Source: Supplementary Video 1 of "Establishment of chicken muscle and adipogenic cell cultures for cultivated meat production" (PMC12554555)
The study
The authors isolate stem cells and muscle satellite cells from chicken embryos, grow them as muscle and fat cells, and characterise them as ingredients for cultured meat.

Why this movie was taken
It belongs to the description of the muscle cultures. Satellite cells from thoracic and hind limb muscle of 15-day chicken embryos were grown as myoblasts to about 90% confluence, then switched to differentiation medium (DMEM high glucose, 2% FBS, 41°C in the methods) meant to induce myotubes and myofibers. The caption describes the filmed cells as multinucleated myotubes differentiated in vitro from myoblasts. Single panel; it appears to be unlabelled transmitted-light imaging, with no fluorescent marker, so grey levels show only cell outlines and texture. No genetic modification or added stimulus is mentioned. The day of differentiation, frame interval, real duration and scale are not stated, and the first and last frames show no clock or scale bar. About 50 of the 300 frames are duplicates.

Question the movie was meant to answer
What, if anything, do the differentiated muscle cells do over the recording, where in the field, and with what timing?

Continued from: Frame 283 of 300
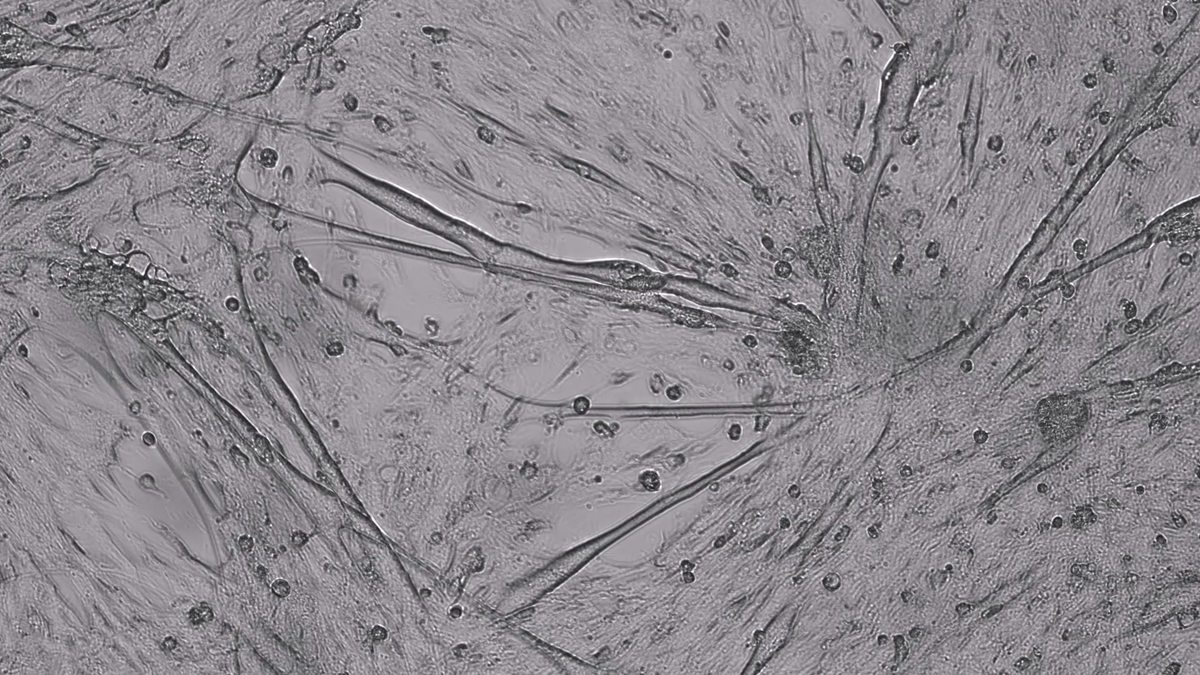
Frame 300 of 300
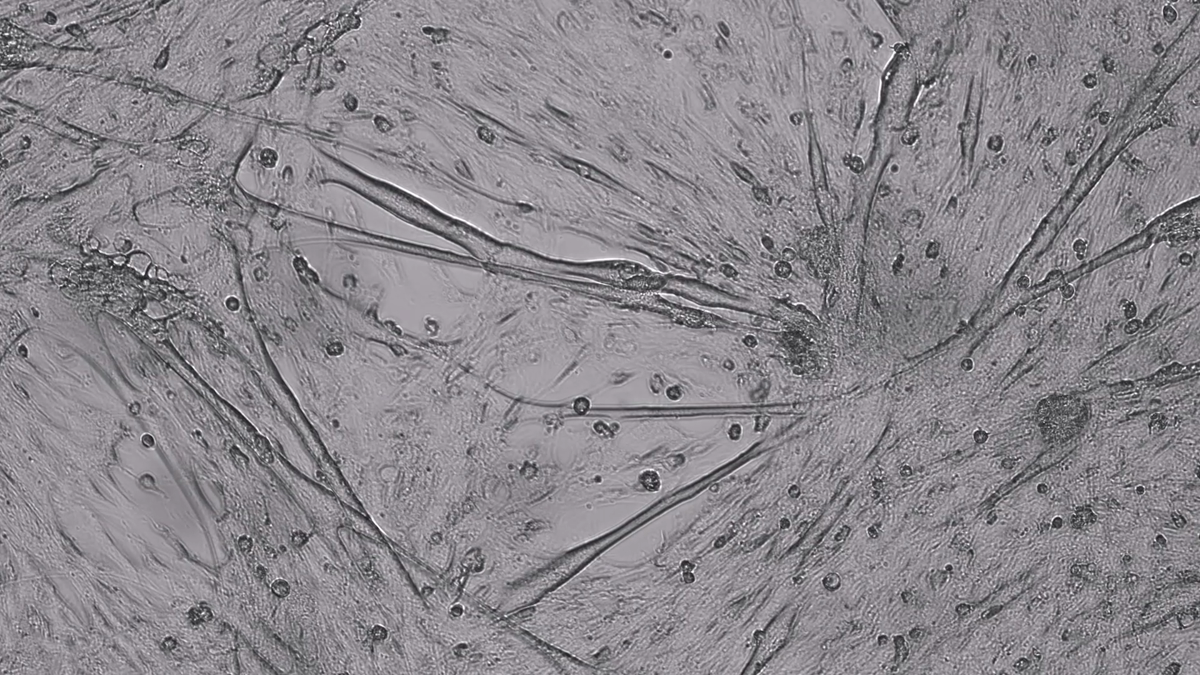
A second group of myotubes contracts at the end, while the thin tube only finishes relaxing. Movement begins around frame 289 in tubes and cells across the gap from the hub, where a curved tube shifts sideways by about a tenth of a round cell's diameter or slightly more. Near frames 292–293 the slender tube beside the thick branched ones and the oblique tube's far anchor follow, the anchor being drawn toward the hub. A tube beyond the branched tubes' outer end moves more from about frame 295. The far-side pair shifts clearly at about frames 295–297, its junction sliding partly toward the hub. Stationary structures between them argue against stage drift.

Such a sequence suggests that activity passes among several tubes, by electrical coupling or by pulling on shared attachments; independent tubes firing close together cannot be excluded. Several of the same tubes were settling back from similar positions in the first frames, so this is probably their second contraction. The thin tube does not join, so at least two mechanical units seem to coexist. Its two contractions, near frames 92 and 229, were local and alike. Recording ends before the new movements can relax. Calcium imaging, a gap-junction blocker and a myosin inhibitor would separate excitation from mechanical drag.

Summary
In culture, myoblasts fuse into multinucleated myotubes, which assemble sarcomeres and may twitch when released calcium activates actomyosin. Here, long, smooth, sometimes apparently branched tubes converge on a dense hub and cross sparse gaps like cables anchored in a sheet of spindle cells.

One thin tube entering the hub contracts twice, at frame 92 and frame 229. Each time it jumps away from the oblique tube by a third of its round cell's diameter in one step and nearly half within about six, straightening as both ends are drawn together. It then relaxes slowly, speeds up about 43 frames after onset, and settles near its resting bow. The two cycles are almost identical. The recording opens during an earlier relaxation of this tube.

A second group contracts weakly near the end, from about frame 289, with movement appearing first across the gap from the hub and last in the far-side pair. Several of these tubes are settling back in the first 20–30 frames, so they too probably contracted before the recording began.

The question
The differentiated cells contract spontaneously, as far as the description allows, since no stimulus is mentioned. Frames 90, 92, 98 and 137 show the thin tube's cycle best; frames 285 and 300 show the second group. The thin tube's onsets are 137 frames apart, and it rests for roughly half of that interval. It acts alone, whereas the second group moves in sequence over about eight frames. The thick branched tubes show no clear shortening.

Fast onset, slow return, shortening between anchors and repetition make active contraction the best reading, though calcium and force are not reported. Unstained nuclei and sarcomeres cannot confirm multinucleation or maturity. Unknown frame timing and duplicates prevent a twitch rate in real time.

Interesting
First, the thin tube repeats one stereotyped cycle and returns almost to the same place. I am confident in the movement, moderately in its cause: all-or-none excitation of a tube on elastic anchors. Its late faster phase resembles biphasic relaxation in isolated myofibrils (PMC7932984). Calcium imaging with timed recording, then blebbistatin, would test this.

Second, two mechanical units share one hub but do not start together. The group may be coupled electrically or through shared attachments; confidence in the order is moderate, because movements are small. Gap-junction block and laser cutting of one tube would separate these.

Third, the hub and the aggregate beyond it barely move when the thin tube shortens, so strain is absorbed near the attachment. The hub may act as a shared, tendon-like anchor, but that is a guess. Staining for vinculin, collagen and fibroblast markers, plus traction measurements, would test it.

A caution: blurred shadows drift slowly across the field throughout. One crosses the spindle cells, the oblique tube's tip and the thin tube, where it could be mistaken for cells bunching or an attachment gathering. Its steady progress also shows that the two contractions are not a replayed clip.

